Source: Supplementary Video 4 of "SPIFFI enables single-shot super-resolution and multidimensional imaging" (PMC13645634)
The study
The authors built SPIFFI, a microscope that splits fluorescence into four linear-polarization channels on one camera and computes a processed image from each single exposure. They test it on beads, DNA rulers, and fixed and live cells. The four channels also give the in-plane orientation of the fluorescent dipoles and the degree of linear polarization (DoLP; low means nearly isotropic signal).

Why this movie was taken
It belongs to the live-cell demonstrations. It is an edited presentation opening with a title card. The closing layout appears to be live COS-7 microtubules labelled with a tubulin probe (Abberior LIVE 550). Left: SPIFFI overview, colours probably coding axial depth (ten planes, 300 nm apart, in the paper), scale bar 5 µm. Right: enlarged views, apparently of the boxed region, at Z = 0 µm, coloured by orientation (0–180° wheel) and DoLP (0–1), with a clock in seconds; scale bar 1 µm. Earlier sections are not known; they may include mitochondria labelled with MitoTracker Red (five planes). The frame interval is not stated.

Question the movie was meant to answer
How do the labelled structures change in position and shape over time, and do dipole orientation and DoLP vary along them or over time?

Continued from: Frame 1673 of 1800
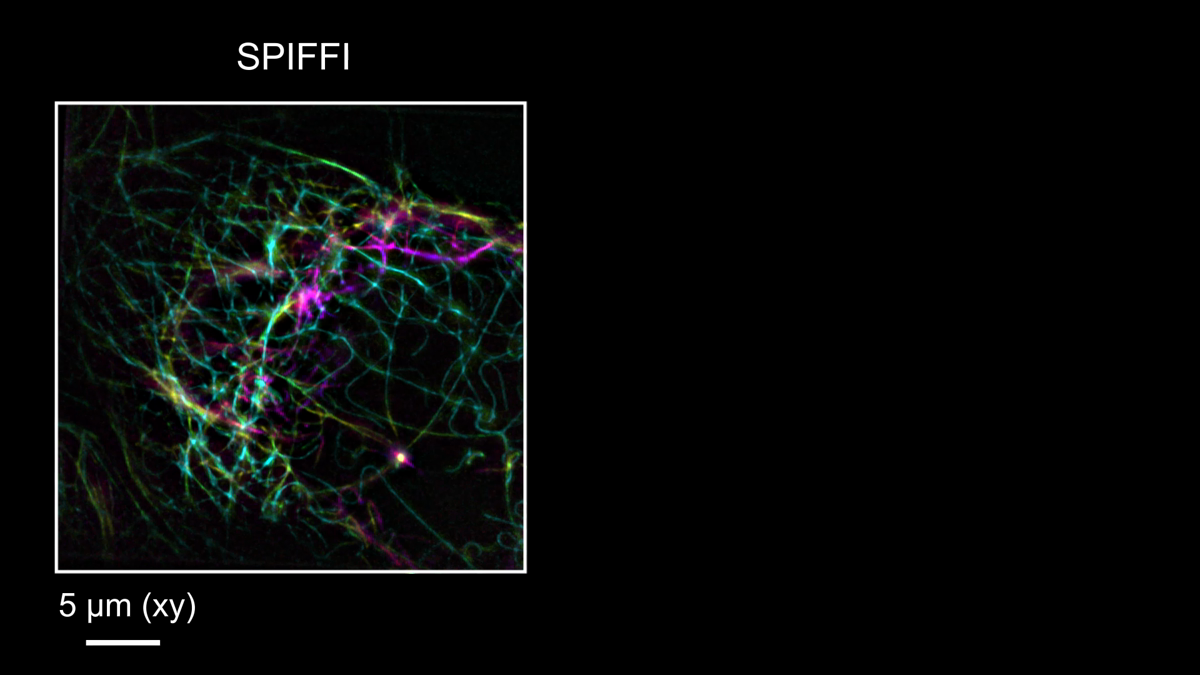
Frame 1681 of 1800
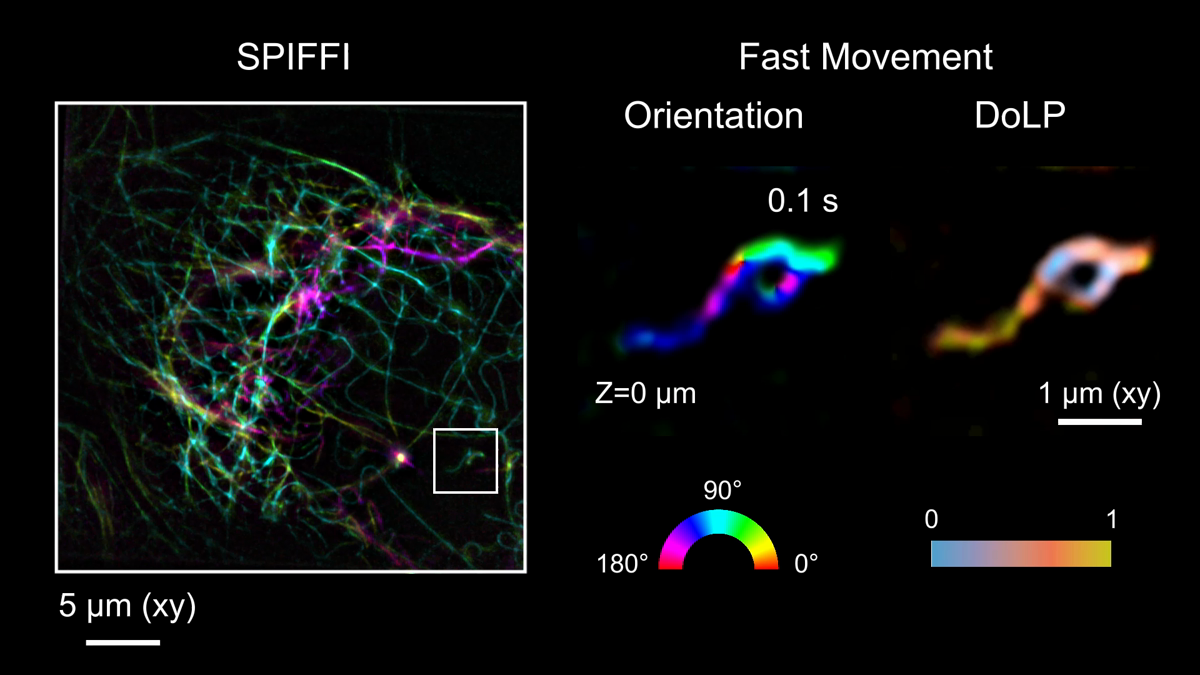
The isolated microtubule piece ends in a small loop, about 0.6 µm across along its centreline, with a short stub beyond it and a tail about 1.5 µm long. This revises my "kinked end". A single microtubule would have to curve to a radius near 0.3 µm, tight enough to risk breaking in other work, so two crossing pieces or polymer held around a vesicle remain possible.

The probe's dipoles again lie mostly across the filament, about 55–90° from its axis. They turn between the shallow tail, the steeper neck and the loop's flat top, but the jump where neck meets loop is too abrupt for bending alone. DoLP is high on the tail, where dimness may inflate it, and lowest on the loop's flanks, where differently directed segments probably blur together. That does not require looser dye.

"Fast Movement" is the authors' label; at 0.1 s no motion can be judged.

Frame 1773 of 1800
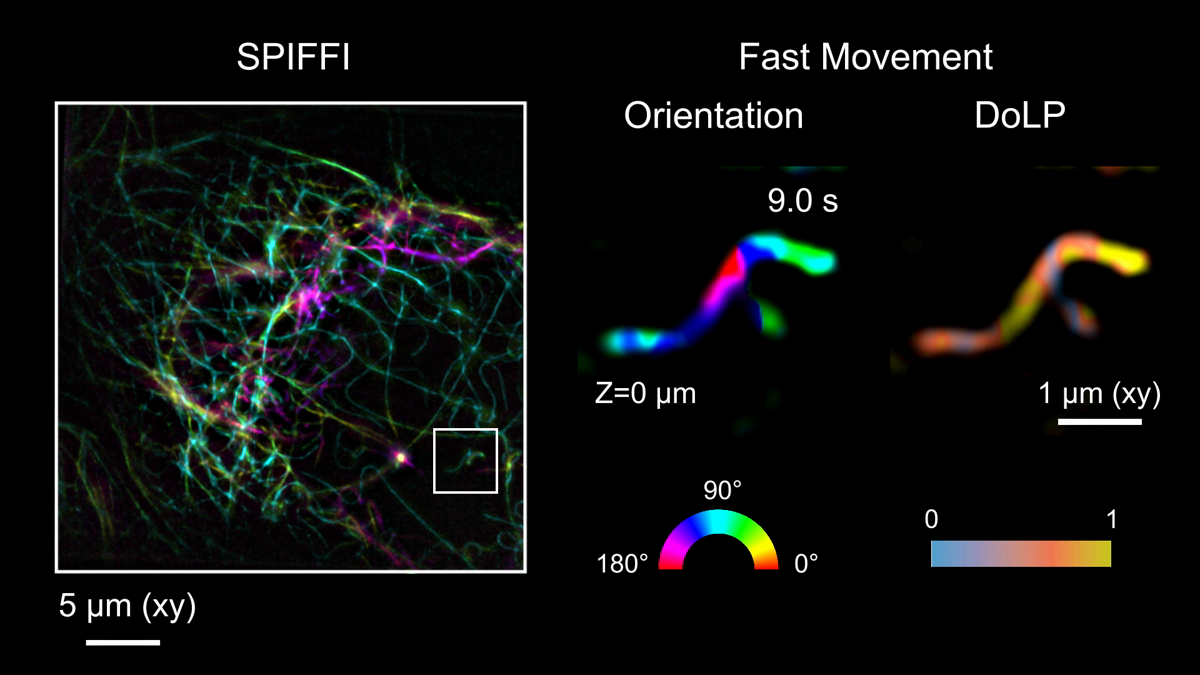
The isolated microtubule piece opens its loop within about 3 s. The lower arm stays joined to the stub until 2.7 s, parts by 3.1 s and lies nearly level to about 5 s. It then swings down to roughly 40° below level by 6.3 s and settles at 40–50° thereafter, its tip having travelled about 0.4 µm. The main filament keeps its S-bend, with its tail end creeping outward by only about 0.2 µm. The loop was therefore more likely a bent filament touched by a separate short piece than one tightly curled microtubule, although breakage or severing cannot be excluded. The arm's link to the neck vanishes and reappears, perhaps dipping out of plane. A motor pull or released elastic strain could drive a swing completed in 1–2 s, which looks more directional than thermal jitter.

DoLP rises along the former loop's top as the arm departs and stays low where the two still meet, supporting blurred orientations over looser dye, though dimming may inflate it. The neck's dipoles stay mostly across it. The arm's dipole angle scatters widely and shifts by only about 20–25° while its axis turns by some 60°, and tail and stub angles flicker, so this cleaner site still fails to show strict following.

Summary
Mitochondria surround an unlabelled, probable nucleus in one living COS-7 cell. They stay parked over the first few seconds, then reshape slowly by about 100 s, probably through cytoskeletal pulling and crowding: a curled mitochondrion rounds into a disc and opens into a mesh of thin tubules, and clusters below the nucleus send out arms. MitoTracker fades across the cell, most likely mainly from bleaching. In close-ups, one thin tubule loses its visible link to a thicker neighbour in xy at 27 s, but the link persists in side view until 30 s, so it probably bent in depth first. At another site two mitochondria appear to touch at 21 s and again at 26–29 s, separating each time, before a bridge forms at about 34 s and lasts through 50 s. The whole-cell view shows that site open again at 76–88 s, so any fusion was probably temporary and remains unproven.

In a second field, microtubules form a sloping network about 3 µm deep, with a long bundle climbing into a dense tuft. Filaments in the crowded region shift by no more than a few hundredths of a micrometre in 5 s, probably because neighbours, or a stabilising probe, restrain them. An isolated piece, with fewer visible links, opens its loop within about 3 s, and its arm swings down between about 5 and 6 s.

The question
The movie answers this partly. Position and shape changes are clear: slow mitochondrial rearrangement (frames 365–461), a lost link (693–825), repeated contacts and then a bridge (889–1009), nearly still microtubules (1521–1597) and the opening loop (1681–1773). The overview beside the mitochondrial close-ups stays at 100 s, so it adds no new times.

Dipole angle and DoLP clearly vary along microtubules. Dipoles lie mostly across the filament, and DoLP is often lower at junctions (1521, 1681). Change over time is less certain. Angle and DoLP stay fairly steady on most of the thick filament, and DoLP rises where the arm leaves the loop (1773), but weakly polarized segments flicker and the arm's angle does not strictly follow its turn. Mitochondrial polarization is not shown.

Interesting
1. The isolated microtubule piece (1681–1773) may be a bent filament with a separate short piece attached, later pulled away by a motor or by released strain. Moderate confidence in two pieces, low in the cause. Test with faster volumetric imaging, dynein or kinesin inhibition, and severing-enzyme knockdown.

2. The bright focus where filaments converge (1337–1457), raised about 1–2 µm, could be a centrosome with few visible spokes, leaving most microtubules organised elsewhere. Low to moderate confidence, since a probe aggregate would look similar. Test with γ-tubulin or pericentrin labelling, and regrowth after nocodazole washout.

3. The mitochondrial tip seems to probe its neighbour, with two brief, dim contacts before a bridge of at least 16 s (889–1009) that later opens. KIF5B-driven tubules that reach, withdraw and sometimes fuse (PMC7478960), or kiss-and-run fusion (PMC3359327), would fit. Moderate confidence in repeated contact, low in fusion. Test with photoactivated matrix GFP for content mixing, microtubule co-imaging, and kinesin-1 or mitofusin depletion.

